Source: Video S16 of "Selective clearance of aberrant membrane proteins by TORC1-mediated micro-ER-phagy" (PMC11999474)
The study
The authors ask how budding yeast handle misfolded or excess ER membrane proteins, in normal growth and under stress, including rapamycin, which inhibits TORC1 and mimics starvation.

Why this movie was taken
It belongs to live 3D confocal imaging of the vacuole (yeast lysosome) and an ER cargo. If S16, the cells are atg1Δ (no macro-autophagy, Doa10 ubiquitin ligase intact), a comparison strain, probably about 30 min after adding 200 nM rapamycin. Green: Deg1-Vma12-GFP, a degron-bearing ER membrane protein normally targeted through Doa10. Magenta: FM4-64, vacuole membrane; white: overlap. Single view, 3D reconstruction; printed labels run from frame 1 (0 s) to frame 3 (10 s), 5 s apart. Most playback frames are therefore probably changes of rendering, and green may be switched off at times. The outlined plane is part of the rendering. Scale bar 2 µm.

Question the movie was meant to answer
Where is the GFP cargo relative to the vacuole membrane, and does the position or shape of either change over 10 s?

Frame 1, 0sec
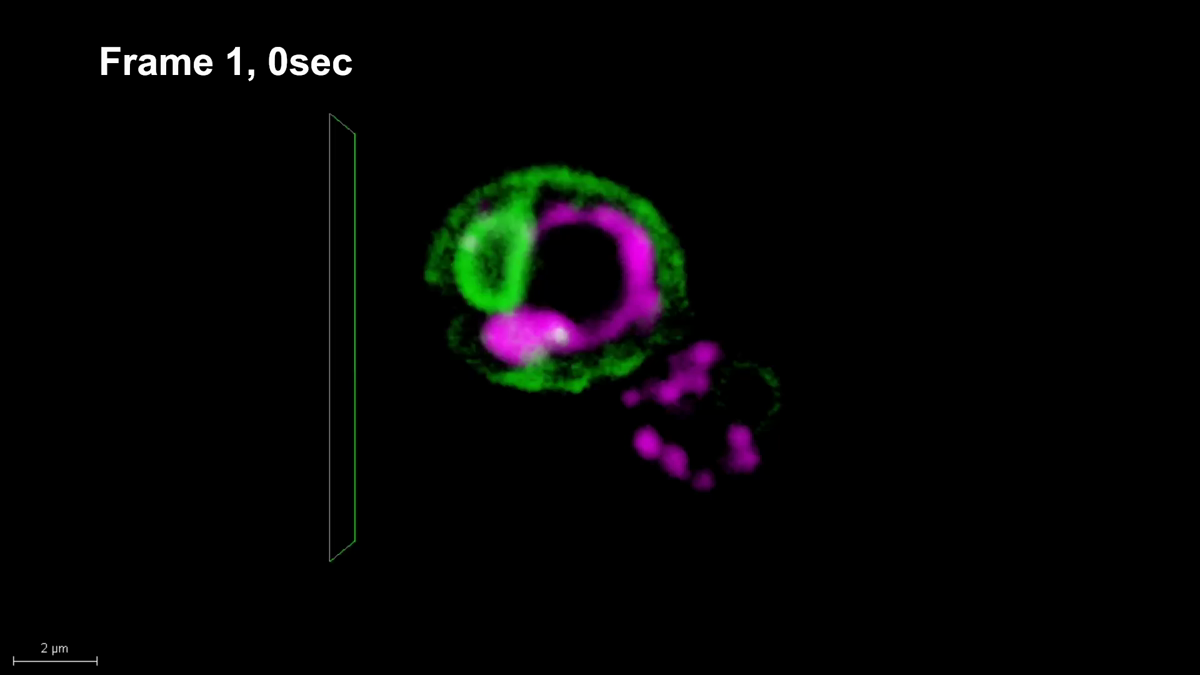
This budding yeast cell keeps Deg1-Vma12-GFP, a degron-bearing membrane protein, in its ER: the GFP traces the nuclear envelope as a closed ring and the cortical ER as a broken rim beneath the plasma membrane, with a strand joining the two. Doa10 normally ubiquitinates such proteins for proteasomal destruction. In other work neither wild-type cells nor single mutants of several autophagy genes accumulated this cargo, whereas doa10Δ cells did [PMC7744050]. So bright ER is unexpected if this is atg1Δ with Doa10 intact, and the strain is best left open. ER can also reach the vacuole in autophagosomes or by micro-ER-phagy, in which the vacuole membrane itself engulfs it. Rapamycin has probably put the cell in a starvation-like state.

At the start, most cargo is in the ER. FM4-64 outlines a large vacuole pressed against the nucleus, and its lumen shows no GFP. A compact FM4-64-rich lobe beside the nucleus carries one bright spot of overlap. The lobe may be a small or folded vacuole or, if the cell lacks Vps27, a class E endosomal compartment, which forms beside the vacuole in such mutants [PMC7542719]. The spot could be ER being captured, but a close ER–vacuole contact blurred by limited resolution would look the same. The adjoining compartment, a bud or neighbouring cell, holds scattered FM4-64 bodies, probably small vacuoles or endosomes, and only a faint ring of GFP about 1 µm across.

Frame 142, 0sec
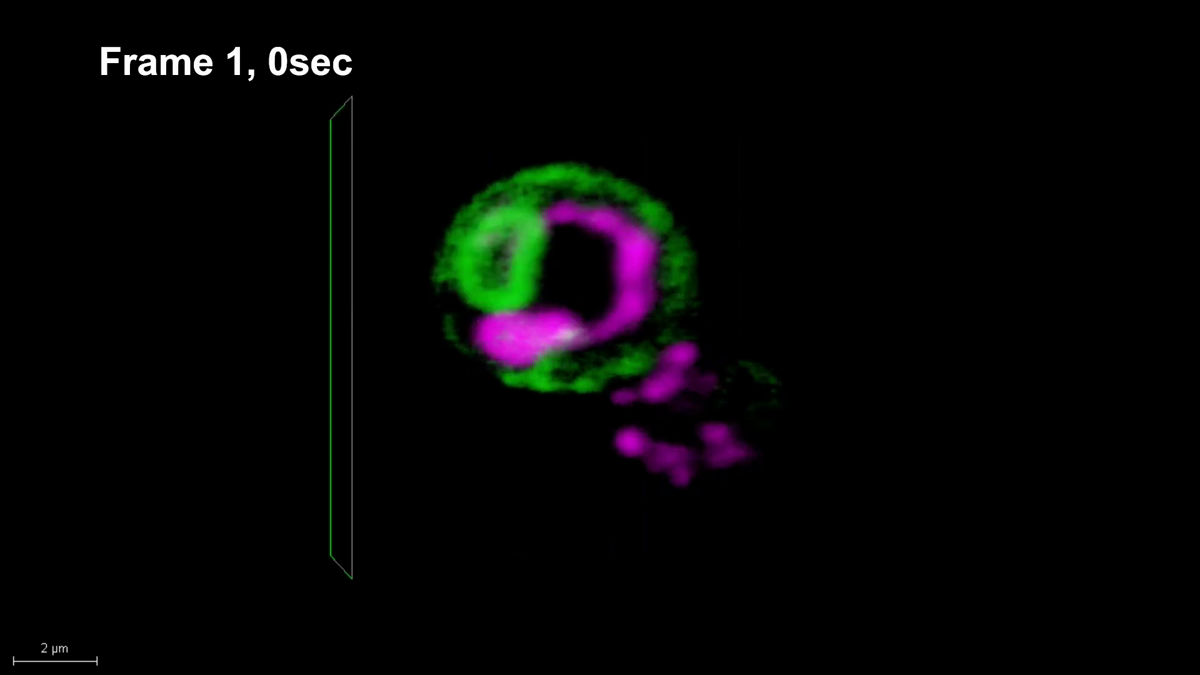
The cell has not moved on in time: this is still the 0 s volume, cut away and then turned, so neither cargo nor vacuole has changed. With GFP hidden, the vacuole membrane proves to be a complete ring, including a thin stretch running along the nucleus that the nuclear envelope's GFP had masked. Here the two organelles lie flush, probably at a nucleus–vacuole junction, which in other work is held together by Nvj1 and Vac8. Small FM4-64 bodies also emerge on the nucleus's far side and may account for the pale overlap on its envelope. A thin strand appears to link them to the ring, so they may be a vacuolar extension or endosomes lying close to it.

The FM4-64-rich lobe joins the ring without a visible gap, so a fold or a tightly apposed compartment fits better than a detached one. Its cargo spot stays where lobe meets ring after turning, though stretched into a streak. That favours real proximity over chance alignment, but cannot separate engulfment from contact. The large lumen still shows no GFP.

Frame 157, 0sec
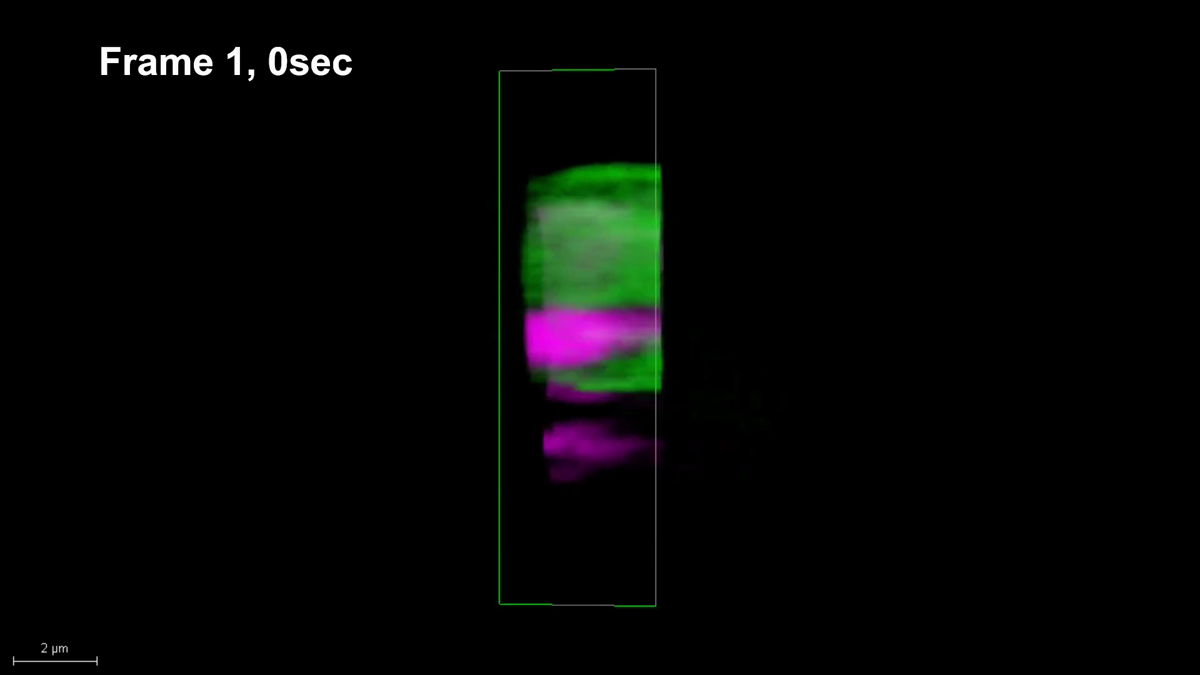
The cell is still at 0 s, now turned until it is nearly edge-on, so neither cargo nor vacuole has moved. The pale overlap that spreads across the nuclear ER is mostly the vacuole wall lining up behind the nucleus, not cargo entering the vacuole.

The side view does revise the shape of the FM4-64-rich lobe: it runs through much of the imaged depth, broad and bright toward one face and tapering toward the other. That suits an elongated fold or neighbouring vacuole better than the compact body described at first, although axial blur exaggerates its length. The cargo signal stays with the lobe throughout the turn and becomes a streak along its thinner part, which supports close association. It could be ER lying along the vacuole membrane or ER in a vacuolar pocket; poor depth resolution cannot separate these. The flat cut faces also leave the ends of both organelles unseen, so enclosure remains unproven.

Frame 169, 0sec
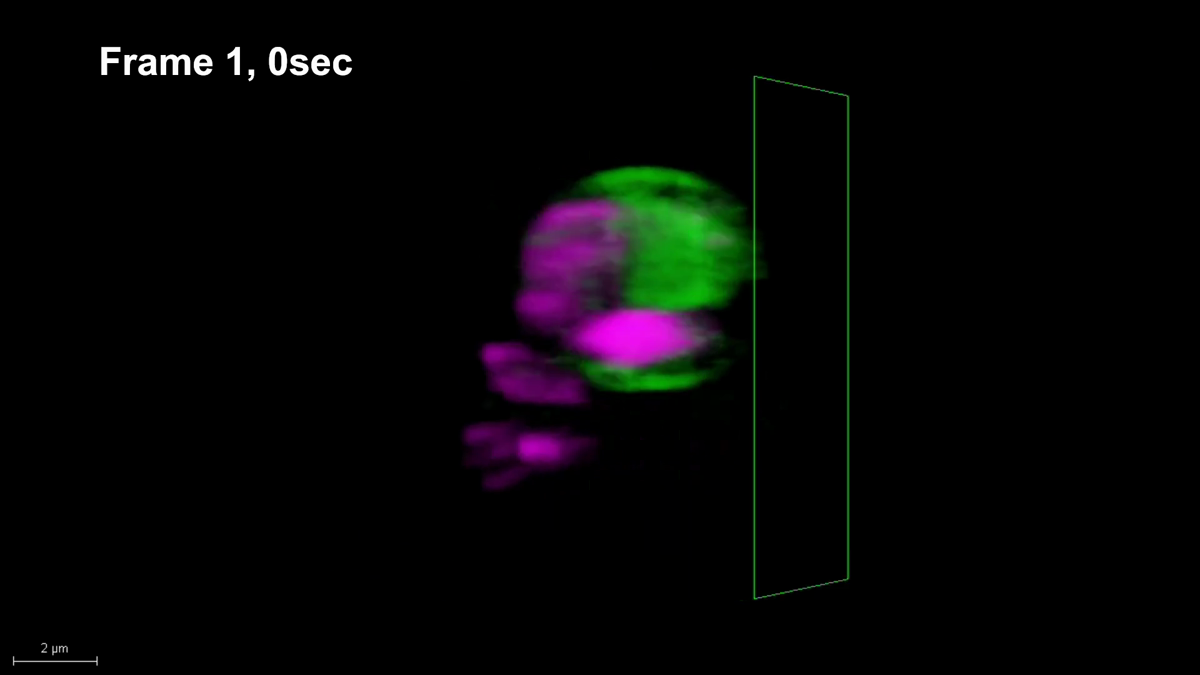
The cell is still at 0 s, so ER and vacuole have not changed; the view has only turned past edge-on. As the large vacuole comes clear of the nucleus, the broad pale overlap on the nuclear ER largely disappears. This confirms that the overlap came mainly from two organelles lined up in depth, not from mixing of cargo and vacuole membrane. A small pale patch persists on the nucleus's far side, where an FM4-64 body, probably an endosome, may lie against the envelope.

The FM4-64-rich lobe now looks like a spindle with a bright core and no obvious GFP in it. Its overlap has shrunk to a faint trace at one tapered end, suggesting that cargo lies along the lobe's margin, not throughout it. ER contact or a shallow pocket would fit, though strong FM4-64 could mask weaker GFP. Faint GFP across the large vacuole is probably overlying cortical ER, so it does not show cargo inside.

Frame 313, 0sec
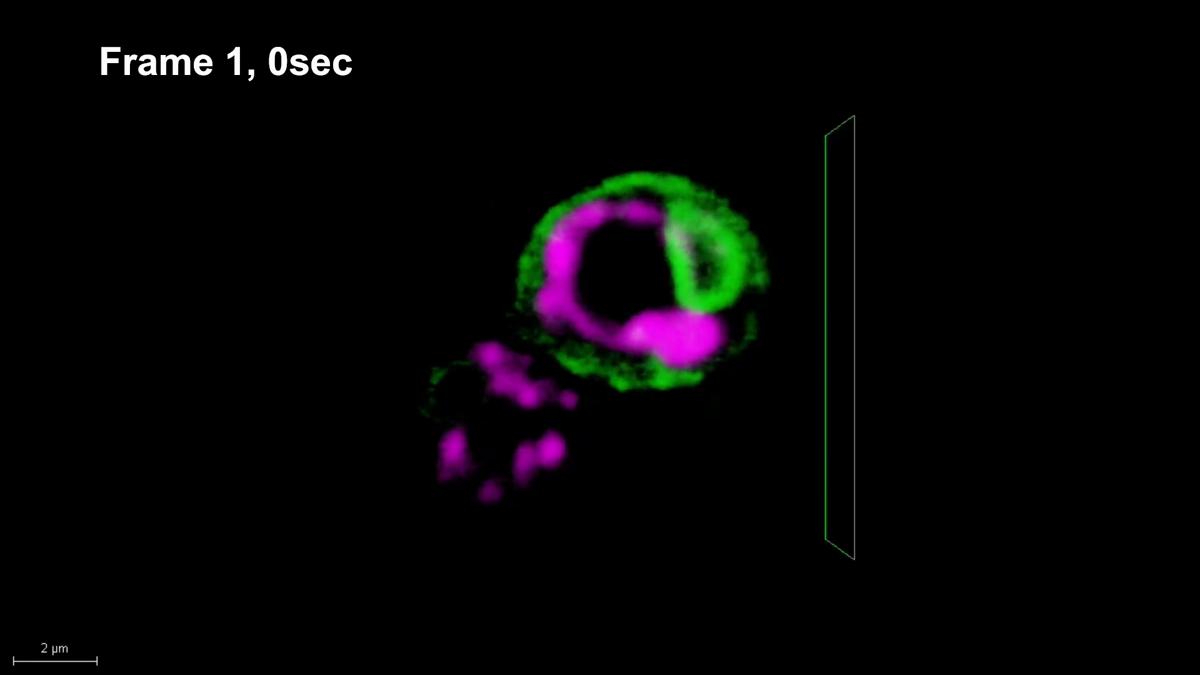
The cell is still at 0 s, so neither organelle has changed. The volume has turned past edge-on until it is seen from its opposite face, and the GFP alone has been cut away across the cell and then restored. Without GFP, the vacuole membrane again forms a closed ring, thin along the nucleus and joined to the FM4-64-rich lobe.

The pale spot where lobe meets ring comes and goes with the GFP. It returns before the nuclear envelope does, so it reflects cargo signal at that site, not just intense FM4-64 or the edge of the nuclear ER. From this face it sits at the mirrored position but shows less than half its earlier brightness, because the thick end of the lobe now lies in front of it. The cargo is therefore set toward the face seen first, where the lobe tapers, and is not spread through the lobe's depth. An ER strand touching the vacuole or ER in a small pocket could each produce it. Similar pale signal on the vacuole wall facing the cortex is probably closely apposed or overlapping cortical ER.

The large lumen remains without visible GFP. Cargo therefore meets the vacuole at its edge, but uptake is not shown.

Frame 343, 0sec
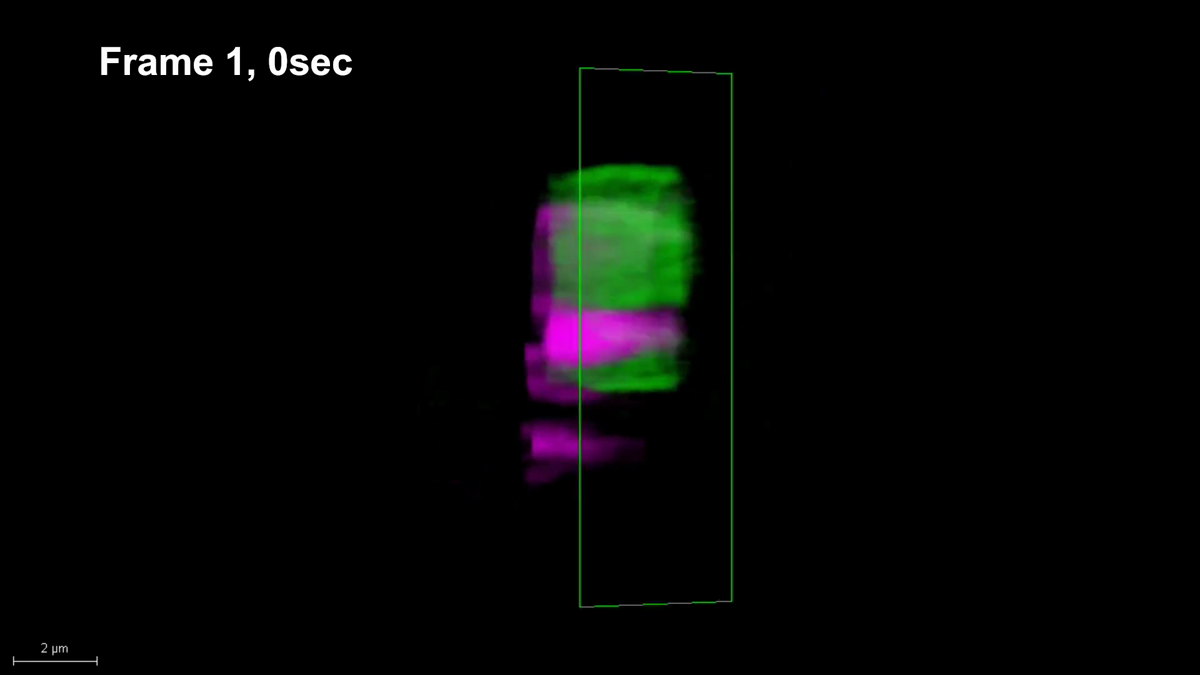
The cell is still at 0 s: the volume has only turned from nearly face-on back to edge-on, so neither cargo nor vacuole has moved. The broad pale overlap on the nuclear ER returns only as the large vacuole slides behind the nucleus along the line of sight, again pointing to alignment in depth, not cargo entering the vacuole. While the lumen is still open to view, it stays free of visible GFP.

The turn weakens one earlier inference. The FM4-64-rich lobe shows little GFP along its tapered end when seen obliquely, and the pale streak there grows as the cortical ER flanking the lobe comes into line with it. I earlier took that streak as support for close association, but much of it is probably overlying cortical ER. The small spot where lobe meets ring, seen face-on, remains the better candidate for ER–vacuole contact, and enclosure is still unproven.

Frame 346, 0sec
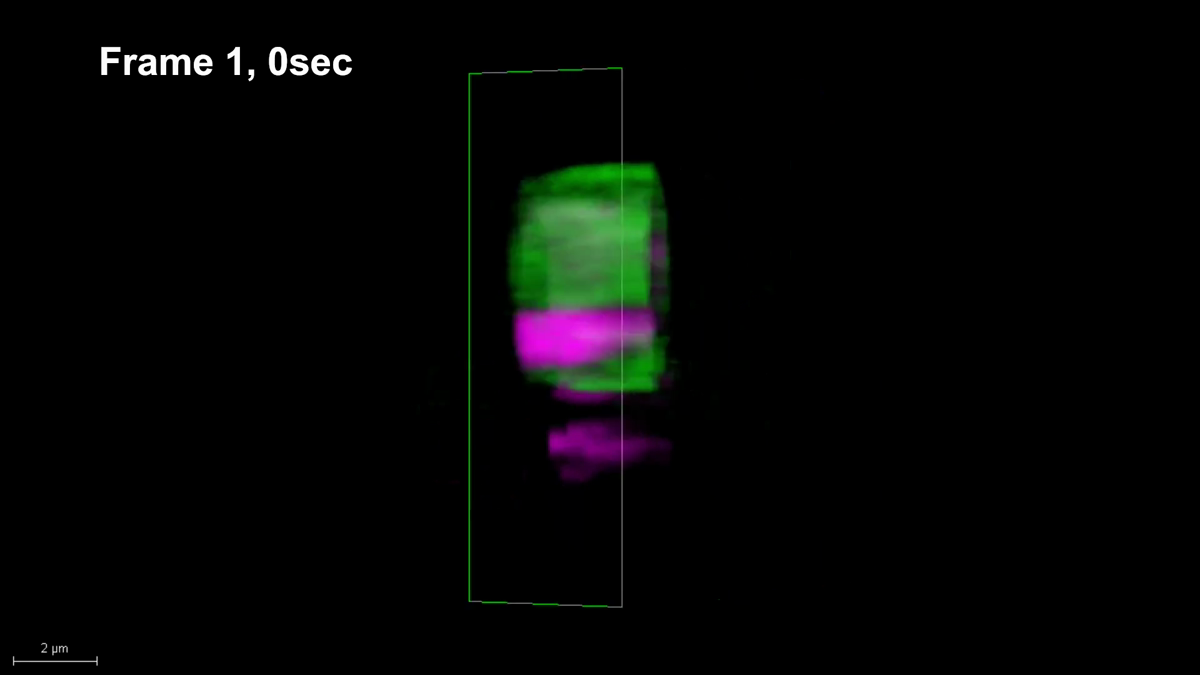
The cell is still at 0 s, so neither cargo nor vacuole has moved; the volume has only swung through edge-on to a slightly different side view. Pale overlap still covers much of the nuclear ER, but its extent shifts with the turn. Meanwhile the vacuole wall that stuck out beyond the ER on one side slips into line with it, and a faint FM4-64 strip, probably another part of that wall, shows at the opposite edge. Again this is alignment in depth, not cargo in the vacuole membrane.

The FM4-64-rich lobe keeps its bright, apparently GFP-free thick end, and the cargo streak stays confined to its thinner part. That persistence is compatible with ER lying along the lobe, but cortical ER extending through the same depth could overlap it from both angles, so contact, pocket and overlay remain unresolved. FM4-64 bodies in the adjoining compartment, with little ER in front of them, show no visible cargo.

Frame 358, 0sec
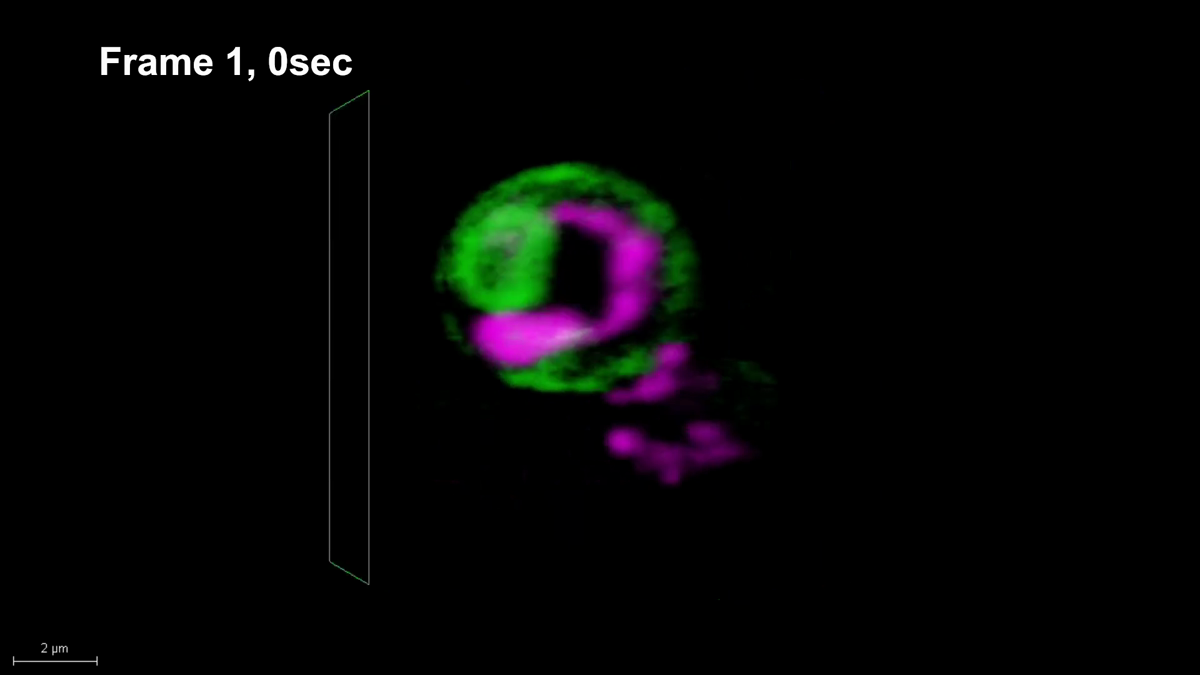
The cell is still at 0 s, so neither ER nor vacuole has changed, but turning it back toward face-on better tests whether cargo meets the vacuole. The pale streak stays at the tapered junction of the FM4-64-rich lobe and vacuole ring throughout the turn, and sharpens as much of the cortical ER beneath separates from that junction. An FM4-64 body near the adjoining compartment makes a useful contrast: it looks pale only while cortical ER lies in line with it, then shows no obvious GFP.

I earlier attributed much of the streak to overlying cortical ER; its persistence now makes a real cargo-bearing strand beside or within the vacuolar fold more likely. Contact and a micro-ER-phagy pocket still look alike at this resolution.

The overlap on the nuclear ER shrinks as the vacuole wall clears it, leaving a small patch, and the reopened large lumen again shows no visible GFP.

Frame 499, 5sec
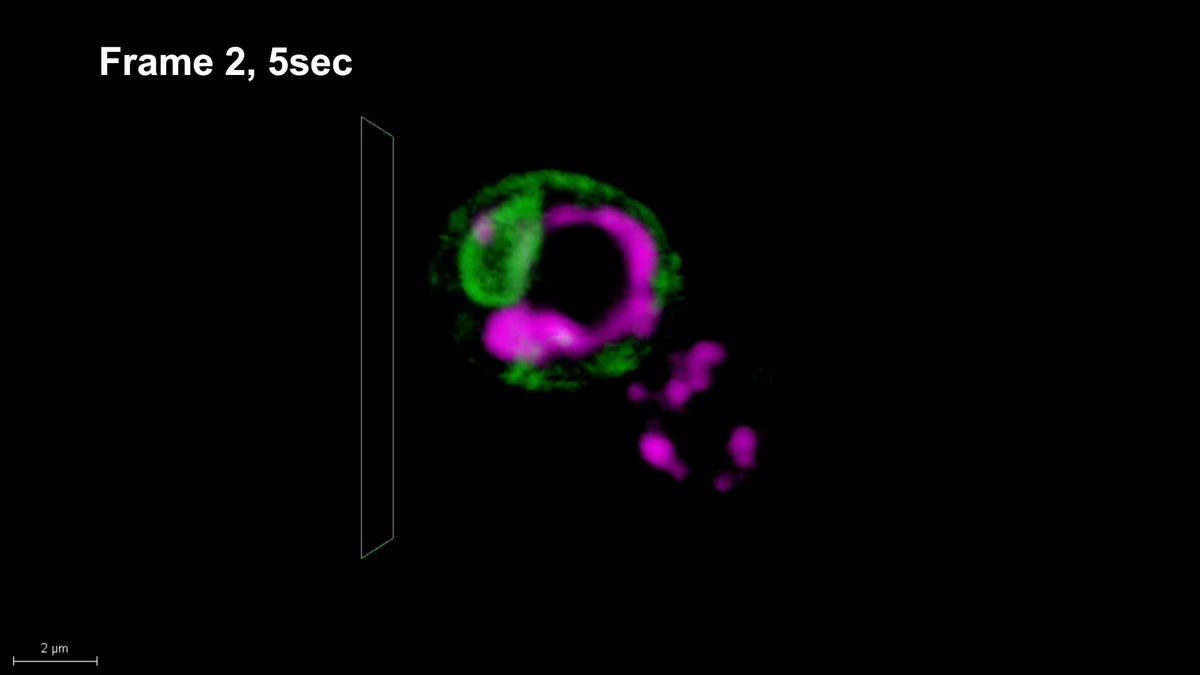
The cell has advanced 5 s. The cargo-bearing spot persists at the junction of the FM4-64-rich lobe and the vacuole ring, shifted by only about 0.1 µm. It disappears when GFP is cut away, so it contains real cargo signal, and it stands apart from the cortical ER beneath. A small micro-ER-phagy pocket or an ER strand gripped in a vacuolar fold would both fit. The large lumen still shows no GFP.

The ER's GFP is dimmer by about 40% in both nuclear envelope and cortex, the spot has dimmed by about a third, and the faint ring in the adjoining compartment has nearly gone, while FM4-64 holds steady. Loss everywhere at once, with nothing gained in the lumen, points to bleaching, not to cargo being delivered and degraded.

The lobe also changes shape from the same viewpoint, from one tapering mass to a round body with a slight waist and a smaller bulge holding the spot. Membrane may be constricting beside the cargo, though a small shift in depth between the two stacks could contribute. On the nucleus's far side, the chain of small FM4-64 bodies has become one larger rounded body on a faint strand to the vacuole ring, which suits either a vacuolar extension drawing up or a docked endosome.

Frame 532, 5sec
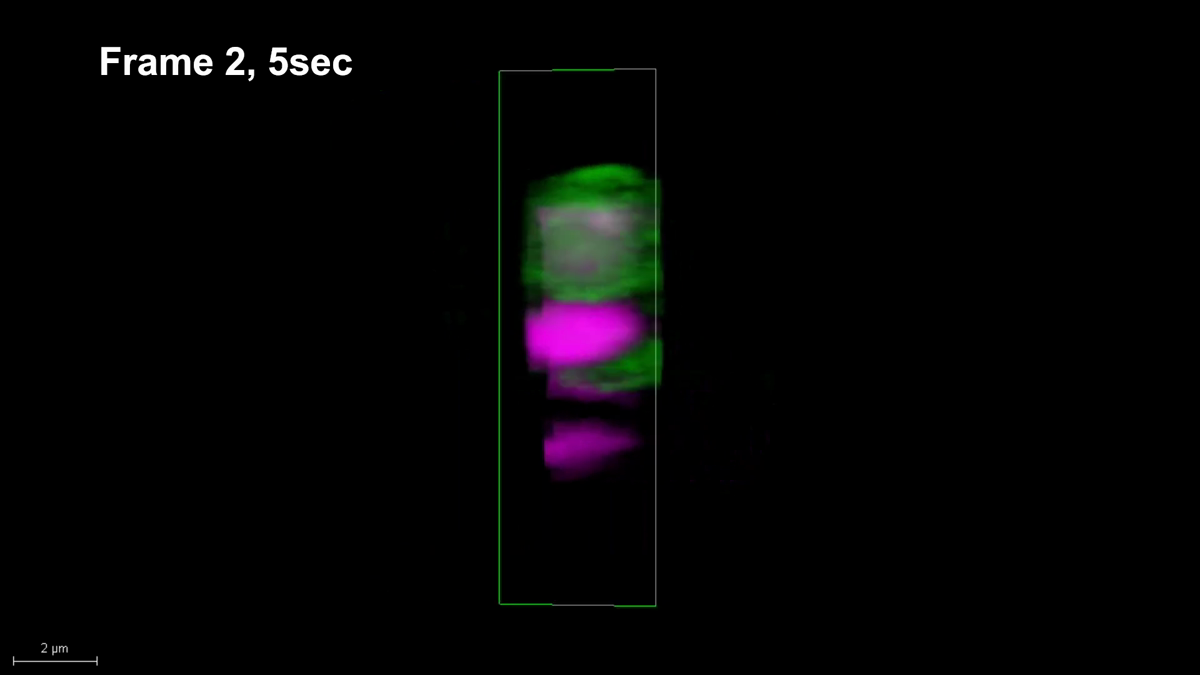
The cell is still at 5 s, so cargo and vacuole have not moved; the turn to edge-on only tests where the cargo lies. Early in the turn, pale signal at the cortical side of the FM4-64-rich lobe fades as the cortical ER separates from it, marking that signal as overlay. The spot at the lobe–ring junction persists and stays at the same place on the vacuole, which strengthens the case for ER held against or within a vacuolar fold. By edge-on it is lost in line with the intensely stained lobe, which could mask it, so neither enclosure nor release can be inferred.

The FM4-64 patch at the nucleus's far side shifts across the nuclear profile and comes into line with the vacuole ring. It therefore probably lies above or below the nucleus, as a vacuolar extension or a docked endosome, and not at the envelope's outer edge. The broad overlap on the nuclear ER again comes from the vacuole aligning with it in depth.

